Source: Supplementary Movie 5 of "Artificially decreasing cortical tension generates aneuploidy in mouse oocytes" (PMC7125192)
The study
The authors alter the tension of the cortex of mouse oocytes in meiosis I, and use live imaging, laser ablation and biophysical measurements to ask what this does to the spindle and chromosomes.

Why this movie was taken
It belongs to the laser ablation experiments, which test whether the actin network transmits forces to the chromosomes. It shows one control oocyte, 6 h 30 min after nuclear envelope breakdown, in a single panel. Histone(H2B)-GFP labels the chromosomes and GFP-UtrCH labels F-actin; both appear in the same grey channel. Microtubules are not labelled. A 355 nm laser was aimed along a line of about 15 µm in the cytoplasm, between one spindle pole and the closest cortex, over several Z planes. The first frame is before ablation; later frames are 20 s apart, on one plane. The legend says 1 minute and the methods 2 minutes; the file has 7 frames, so the total time is uncertain. No scale is given.

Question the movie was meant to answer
What happens to the F-actin network and to the chromosomes after the laser cut, where and when?

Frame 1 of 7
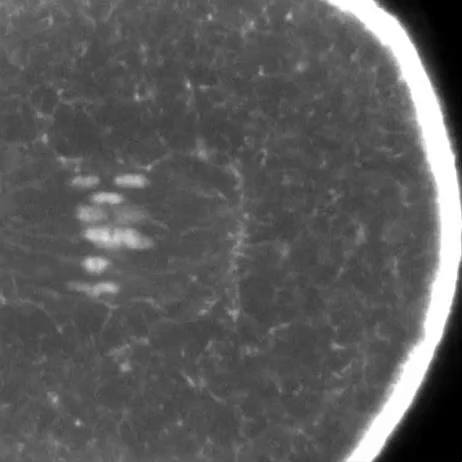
This mouse oocyte is in late meiosis I, when it must move its spindle to the cortex and divide very unequally. Chromosome pairs (bivalents) are held under tension by spindle microtubules, which are unlabelled here. From earlier work, formin-2 and Spire nucleate a cytoplasmic actin meshwork, and myosin II pulling on it near the spindle poles helps move the spindle; a thick cortical actin layer also forms and lowers cortical tension.

Before the cut, the H2B-labelled bivalents sit in a loose band across the spindle equator, stretched along its axis and slightly staggered. No separation into two sets is visible, which fits metaphase or late prometaphase. UtrCH shows F-actin as a sparse cytoplasmic mesh, a cage outlining the spindle, faint fibres running within it, and a denser band across the end facing the nearest cortex, probably capping that pole. The cortex is far richer in F-actin, and its signal is saturated, so its fine structure can't be judged. Mesh fills the gap between pole and cortex without a break.

The laser will sever that mesh. If it carries tension to the spindle, its cut edges should recoil and the chromosomes may shift; if it is slack, they should barely move. A single frame cannot show which.

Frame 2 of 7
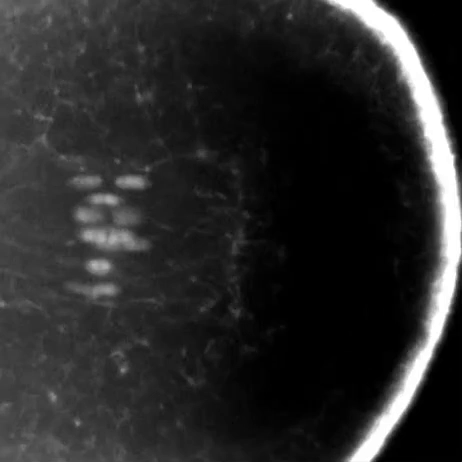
The laser has wiped out most UtrCH signal between the spindle pole and the nearest cortex, but neither the pole nor the cortex springs away. The loss spreads well beyond a narrow line and fades smoothly into the spindle, while H2B stands as far above its surroundings as before, so the display was not simply darkened. Probably part of the loss is bleached GFP-UtrCH, with bleached unbound probe diffusing outward, and part is severed F-actin; darkness alone cannot separate these. Remnants of mesh near the pole and near the cortex keep their pre-cut pattern, dimmed rather than torn away, which favours bleaching at those edges. The saturated cortical band narrows, without a clear change in the cell outline.

The pole's F-actin cap flexes slightly without a net shift. The bivalents keep their order but do adjust: the largest mass steps away from the cut by nearly a tenth of its length, while the small bivalent beside it steps toward the cut, so the stagger between them falls by about 40%. The opposed directions argue against one pull released on the whole spindle. Each chromosome may be settling toward the equator as forces change, but single bivalents in an uncut control also make comparable 20 s moves.

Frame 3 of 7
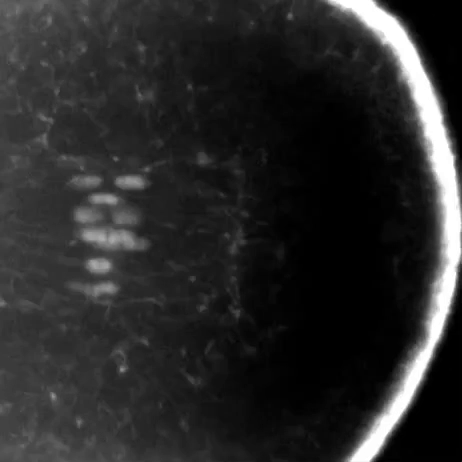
Over this interval the oocyte redistributes its UtrCH probe more than it moves any structure. The diffuse haze on the far side of the spindle dims, while the margins of the dark zone become faintly visible and its darkest part shrinks. That flattening gradient is what exchange of bleached and intact unbound probe through the cytosol would produce, so it supports bleaching as a large part of the loss. The centre stays almost empty, with no clear regrowth of mesh, so how much F-actin was actually severed remains unresolved.

The pole's F-actin cap holds its place. The mesh remnant straight beyond it edges very slightly toward the spindle, by an amount close to the background jostling, so this is not yet a clear recoil. In the mesh around the spindle, fine filaments change shape while many bright nodes persist, probably ordinary turnover and motor-driven jostling.

The bivalents keep their order, stretch and stagger; shifts are tiny and share no direction. The spindle is thus quieter than in the interval spanning the cut, with no delayed release of the chromosomes. That weakens the idea of one strong pull on them, although spindle microtubules could hold them against a modest force change.

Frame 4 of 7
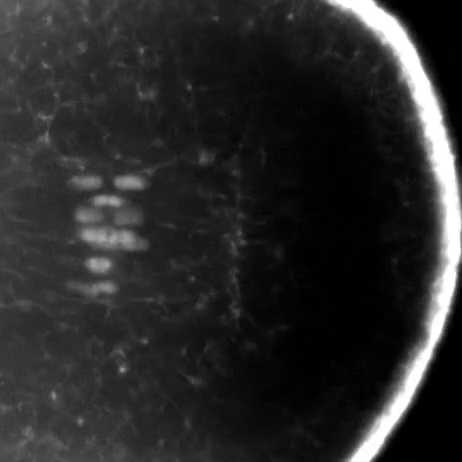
About a minute after the first frame, the spindle still holds its chromosomes in place. The H2B-labelled bivalents keep their order and length, and the paired masses keep almost the same gaps, so there is neither a release of stretch nor an anaphase-like separation. One small bivalent edges toward the cut side by about a tenth of its length, but its neighbours hardly follow. That looks like individual jitter, probably from its own kinetochore microtubules or a slight focus change, rather than a pull or recoil transmitted to the whole spindle.

The F-actin cap stays put along most of its length, while one end and the adjoining strands along the spindle's edge shift slightly toward the chromosomes. The remnant beyond the cap also creeps that way, still by very little. Around the spindle, fine filaments rearrange between persistent nodes, and the cage outline remains, as expected of a network still turning over.

In the ablated zone UtrCH keeps returning, more slowly: its darkest area shrinks again and even its centre now lifts just above black, as a faint haze without clear new mesh. Probe mixing therefore continues, and the remaining darkness still cannot separate lost filaments from bleached ones.

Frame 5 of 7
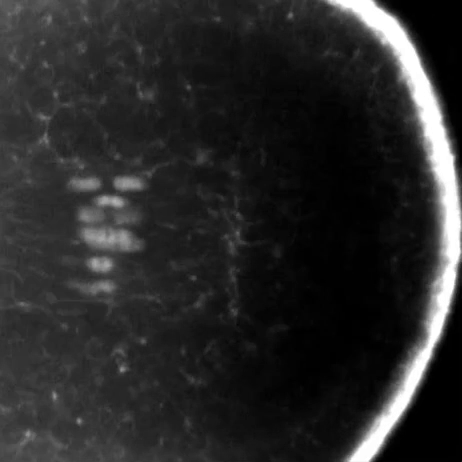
The pole's actin begins to yield slightly, about 80 s after the first frame. The whole F-actin cap shifts toward the chromosomes, ending about 2% of the pole-to-equator distance from where it began, and the remnant beyond it moves the same way. Bright nodes in the mesh away from the spindle barely move, so this is not drift of the oocyte. Slow relaxation of the pole after losing its outward actin link would look like this, but so would a small focus change or remodelling of the cap.

The chromosomes match it only in part. The largest mass and the dimmer pair pull in their cut-facing ends a little, yet two small bivalents near the equator edge toward the cut side, while the separated pair at the spindle's margin slips minutely away from it. Such mixed movements still look mainly like independent kinetochore-microtubule adjustments.

A short filament running from the cap into the dim zone, already faintly present after the cut, is now brighter, probably from returning probe or a change of plane. The centre of the ablated zone stays dark, with no mesh rebuilt toward the cortex, whose outline is unchanged. Elsewhere the mesh keeps rearranging around persistent nodes, so actin turnover continues outside the damaged region.

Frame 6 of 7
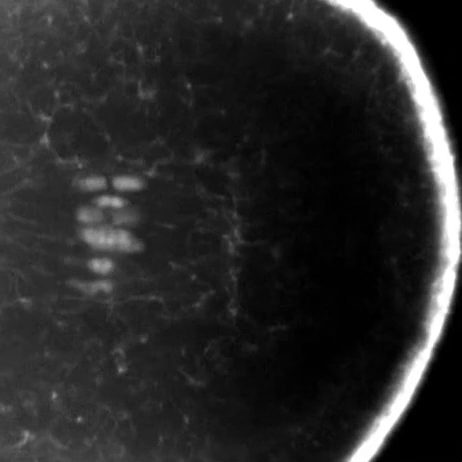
The spindle makes one noticeable local adjustment. In the separated H2B-labelled pair at the spindle's margin, the half farther from the ablated zone moves toward the equator while its partner barely moves, so their gap shrinks by about 40%. If they are one bivalent, its stretch has eased, the opposite of anaphase separation. If they are two chromosomes, one has simply moved. A recoil from the cut would be expected to act first on the cut-facing half and shift neighbours too, yet the other bivalents stay nearly still, so a kinetochore-microtubule oscillation or a tilt through focus is likelier.

The F-actin cap and the remnant beyond it creep a little further toward the chromosomes, in the same direction as before, while distant mesh nodes stay put. A drift that persists over successive intervals is more like slow relaxation of the pole region than random jostling, though it remains very small. The short filament beside the cap persists, so a passing fluctuation is less likely. Faint fibres in the far half of the spindle and along its edge look clearer, through remodelling or a slight focus change. The ablated zone remains dark, with no clear mesh rebuilt.

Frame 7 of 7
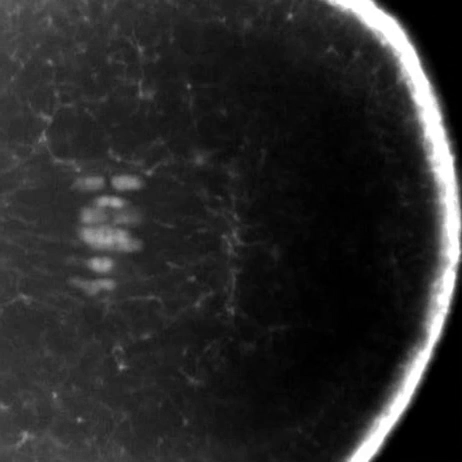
The spindle ends the movie with its chromosomes still aligned, in a band about 17% narrower than before the cut. The two halves of the pair at its margin slip slightly away from the ablated side together, keeping the narrowed gap, so the earlier narrowing was not a one-frame flicker. The dimmer pair now closes up too: its far half moves toward the equator while the outer edge of its cut-facing half draws in. The lowest bivalent edges toward the cut and the largest mass barely moves. Such opposed movements shorten the band from both sides, which fits easing of stretch or separate kinetochore-microtubule adjustments better than one transmitted pull.

F-actin along the cage near the marginal pair rearranges into clearer oblique strands, showing continued remodelling. The pole's cap moves slightly inward again, ending about 4% of the pole-to-equator distance closer to the chromosomes, and the remnant beyond it retreats with it. The ablated zone remains dark, with only faint haze and texture and no cortical deformation.

In this oocyte, then, losing UtrCH signal between pole and cortex brought no abrupt recoil, but a small, slow inward drift of the pole's actin and a narrower chromosome band. That suggests a weak outward pull may have been lost; normal oscillation, tilt or a focus change remain possible.

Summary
This meiosis I oocyte holds bivalents on a microtubule spindle embedded in a formin-2/Spire actin mesh. Other work describes this mesh anchoring the spindle to the cortex, with myosin II pulling at the poles (PMC8077531); a rival model has actin pushing from the spindle's surroundings (PMC6959240). Before the cut (frame 1), H2B marks bivalents stretched along the spindle axis, and UtrCH shows mesh joining the actin-capped pole to the cortex. By frame 2 (about 20 s), most UtrCH signal in that gap is lost without abrupt recoil, while the largest chromosome mass and a small bivalent shift in opposite directions, each toward the equator. At about 40 s (frame 3) the edges of the dark zone soften, probably as bleached and intact probe mix. From frame 4 (about 60 s) to frame 7 (about 120 s, if frames are 20 s apart), faint haze keeps returning but no clear mesh does, while mesh elsewhere remodels.

Over frames 4–7 the pole's cap drifts inward, ending about 4% of the pole-to-equator distance closer to the chromosomes, and the mesh remnant beyond it, already creeping that way, retreats with it. The chromosome band narrows by about 17% between first and last frames, mostly after frame 5. Anaphase does not begin.

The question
The movie answers this partly. F-actin signal disappears between pole and cortex by frame 2, spreading well beyond a line, and is not visibly rebuilt by frame 7. Bleaching and severing cannot be fully separated, although remnants near the pole and cortex keep their pre-cut pattern. They do not spring apart: the pole-side remnant creeps toward the spindle, and the cortex-side mesh shifts much less, in the same direction. The chromosomes make mixed shifts across the cut and are nearly still in the next interval. The marginal pair's gap ends about half its initial width, closing mainly in frame 6; the dimmer pair closes in frame 7; the largest mass's cut-facing end moves inward in frames 2 and 5–7. The two small bivalents end closer to the cut. Slow loss of outward pull could explain the narrowing, but so could normal oscillation, tilt or focus change. In the paper's uncut control (Movie 7), single bivalents make comparable 20 s moves, although its band does not narrow over one minute. One cut oocyte on one plane cannot establish force transmission.

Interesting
1. The chromosome band narrows as the pole's actin cap shifts inward, while the intact mesh away from the spindle stays put on average, arguing against whole-cell drift. The half-spindle may slowly relax when its actin link weakens. Confidence is moderate for the drift, low for the cause. Tracking kinetochores and poles in 3D, in cut, uncut and bleach-only oocytes, would test it.

2. The actin cap survives at the pole while the adjoining mesh signal vanishes, and a short filament pointing from it into the gap is visible from just after the cut. The cap may be a more stable, locally nucleated or pole-anchored structure. Its persistence is clear; the explanation is a guess, since it may simply have received less laser light. Targeted FRAP of cap and mesh, and formin-2 or myosin II inhibition, would help.

3. Beside the spindle, F-actin outlines a rounded, mesh-poor region that persists throughout. It may enclose a large organelle or organelle cluster; in other work, ER-like vesicles and mitochondria encircle the meiosis I spindle (PMC6959240). Confidence is moderate for the structure, low for its identity. Membrane and mitochondrial dyes with Z-stacks would identify it.

